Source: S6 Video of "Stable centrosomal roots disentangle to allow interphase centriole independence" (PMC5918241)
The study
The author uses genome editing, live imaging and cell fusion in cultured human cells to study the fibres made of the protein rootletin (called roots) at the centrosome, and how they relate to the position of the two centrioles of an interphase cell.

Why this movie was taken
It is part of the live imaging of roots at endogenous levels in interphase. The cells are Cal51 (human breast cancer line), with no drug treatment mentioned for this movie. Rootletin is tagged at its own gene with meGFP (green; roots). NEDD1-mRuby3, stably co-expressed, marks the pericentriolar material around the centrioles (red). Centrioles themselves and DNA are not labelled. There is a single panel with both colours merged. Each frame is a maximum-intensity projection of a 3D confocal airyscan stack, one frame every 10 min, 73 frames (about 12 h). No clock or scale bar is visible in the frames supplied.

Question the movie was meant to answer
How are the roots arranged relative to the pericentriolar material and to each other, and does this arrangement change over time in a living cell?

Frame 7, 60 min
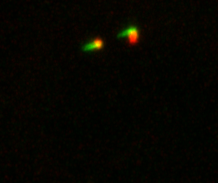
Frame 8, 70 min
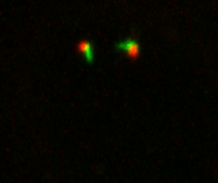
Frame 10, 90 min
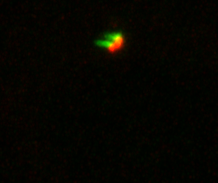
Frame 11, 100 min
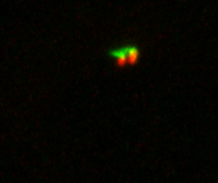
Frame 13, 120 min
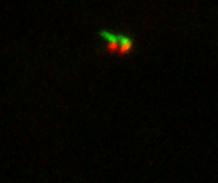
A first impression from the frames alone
Centrioles repeatedly part and re-pair while both roots persist. Seen: the NEDD1 foci part and come back several times (wide at 60-70, 150-160, 180-190, 610 and 710 min; close at 90, 170, 210-380 and 640-660 min). Both rootletin roots stay prominent throughout, with no clear mitotic enlargement of the PCM. Known: linker loss before mitosis is normally tied to Nek2-driven dismantling of the linker. Inference: interphase cohesion here is a reversible engagement between lasting roots, not assembly and disassembly of a strut. It matters because one cell passes in and out of the 'split' state, so a fixed-time count of split centrosomes would misclassify it.

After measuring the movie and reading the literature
Centriole pair repeatedly parts; its fibres persist
In one living cell, the two halves of the centrosome come apart four times in 12 hours and rejoin at least three times while the fibres on each half remain, which is what the source paper made this movie to show.

The centrosome of an interphase cell holds two centrioles, each with rootletin fibres. The reader saw the two part and re-pair while both sets of fibres lasted, and proposed reversible engagement of lasting fibres in place of a strut built and taken down.

What cannot be tested comes first. The files are projections, with no DNA label in S6, no bleaching of one root and no force perturbation, so 3D spacing, stage, exchange and cause stay open.

The observation holds for the one cell filmed. Tracking the NEDD1 peaks over 73 frames gives a median spacing of 0.92 um and a maximum of 3.5 um. The pair passes 2 um in four episodes, at 60, 160, 610 and 710 min; three re-pair and the last is unfinished. A fixed-length pair at random tilt would be below 0.3 of maximum in 5% of views; 63% are. In S7, chosen by the author as cohered, it does not happen.

The roots last. Both are seen, with similar brightness, in all 25 frames where they are apart. Total green across the four wide episodes changes by -9% to +10% with no consistent direction; two measures rise slightly in splits at the 1.5 um cut, the opposite of loss. In S2 parting and rejoining also occurs with roots present, and roots do vanish at mitosis. Fig 4A's lower root area in split centrioles seems contrary, but the paper reads it as two equal roots shared out. FRAP recovery of about 30% leaves room for minor exchange.

The interpretation is partly supported. Lasting roots and reversible parting are seen; that roots meeting is what restores cohesion is not. The paper says re-merging roots need not join, its author later added direct cNap1 contact, and microtubules can hold unlinked centrosomes near each other.

None of this is new. The S6 caption names splitting and remerging, Fig 3K prints the 60-90 min cycle of this movie, the text says pairs split and rejoin 'often repeatedly', and Fig 3G poses the same two models. Four of five other movies opened show parting and rejoining.

Left over is a full time course of one cell: 19% of frames split, in bouts around a quiet 3 h. It resembles the Cal51 population figure, but one selected cell cannot carry that.

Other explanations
1. Constant 3D spacing at changing tilt (under 2%): a 3.5 um pair at random tilt would be below 0.3 of maximum in 4.6% of views; observed 63%. Hours of preferred z-alignment are not formally excluded in a projection.
2. Roots dissolve and regrow between frames (about 3%): against it, green is not lost in any consistent way during parting and assembly takes hours. A partial exchange of subunits is not tested.
3. A thin link too faint to see stays throughout (10-15%; compatible with visible disentanglement): the paper cannot totally exclude it and found none at high contrast in S5 Fig.
4. Early mitotic separation via Nek2 (about 2% for the first three wide episodes, which re-pair). The fourth is open when the movie ends and cannot be staged; roots are still present then. No Nek2 test exists here.
5. Two cells or tracking error (under 1%): one pair followed by eye.
6. Microtubule forces help bring the pair back (about 50% as a contributing cause; untested here): in C-Nap1 knockout RPE1 cells microtubules keep unlinked centrosomes about 2 um apart with back-and-forth motion.

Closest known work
PMC5918241 (source; opened) is the nearest: same movie, same claim. Left over is only the full 12 h distance trace and the episode count for this one cell.
PMC9595518 (opened at passages): Mahen 2022, U2OS with rootletin-meGFP and cNap1-mScarlet-I; dynamic contacts, rootlets that touch or move independently, centrioles that 'dynamically split and rejoin'. Differs in cell type, 12 s to 1 min intervals, and in crediting cNap1 contact as well as rootlets.
PMC4441491 (opened at passages): live wild-type RPE1 pairs stay 0.5-1.0 um apart, which goes against wide swings being general to all cells; C-Nap1 knockout pairs move back and forth about 2 um apart under microtubule control.
PMC9597181 (opened at passages): review citing the source; only references were returned.
Jean 1999 and Piel et al.: known only as citations; not opened.

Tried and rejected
Green loss during splits: tested with five measures and two cuts, plus before/during/after for four episodes. No measure shows a significant loss; one episode drops 9% and one rises 10%. Two measures show a small significant gain at 1.5 um, which I read as less overlap in a maximum projection (inference). Tilt rejected on the distance distribution. First guess of 20-27 px/um was wrong and replaced by calibration to Fig 3K. Automatic tracking of S4 and S5 was too noisy, so these were judged by eye.

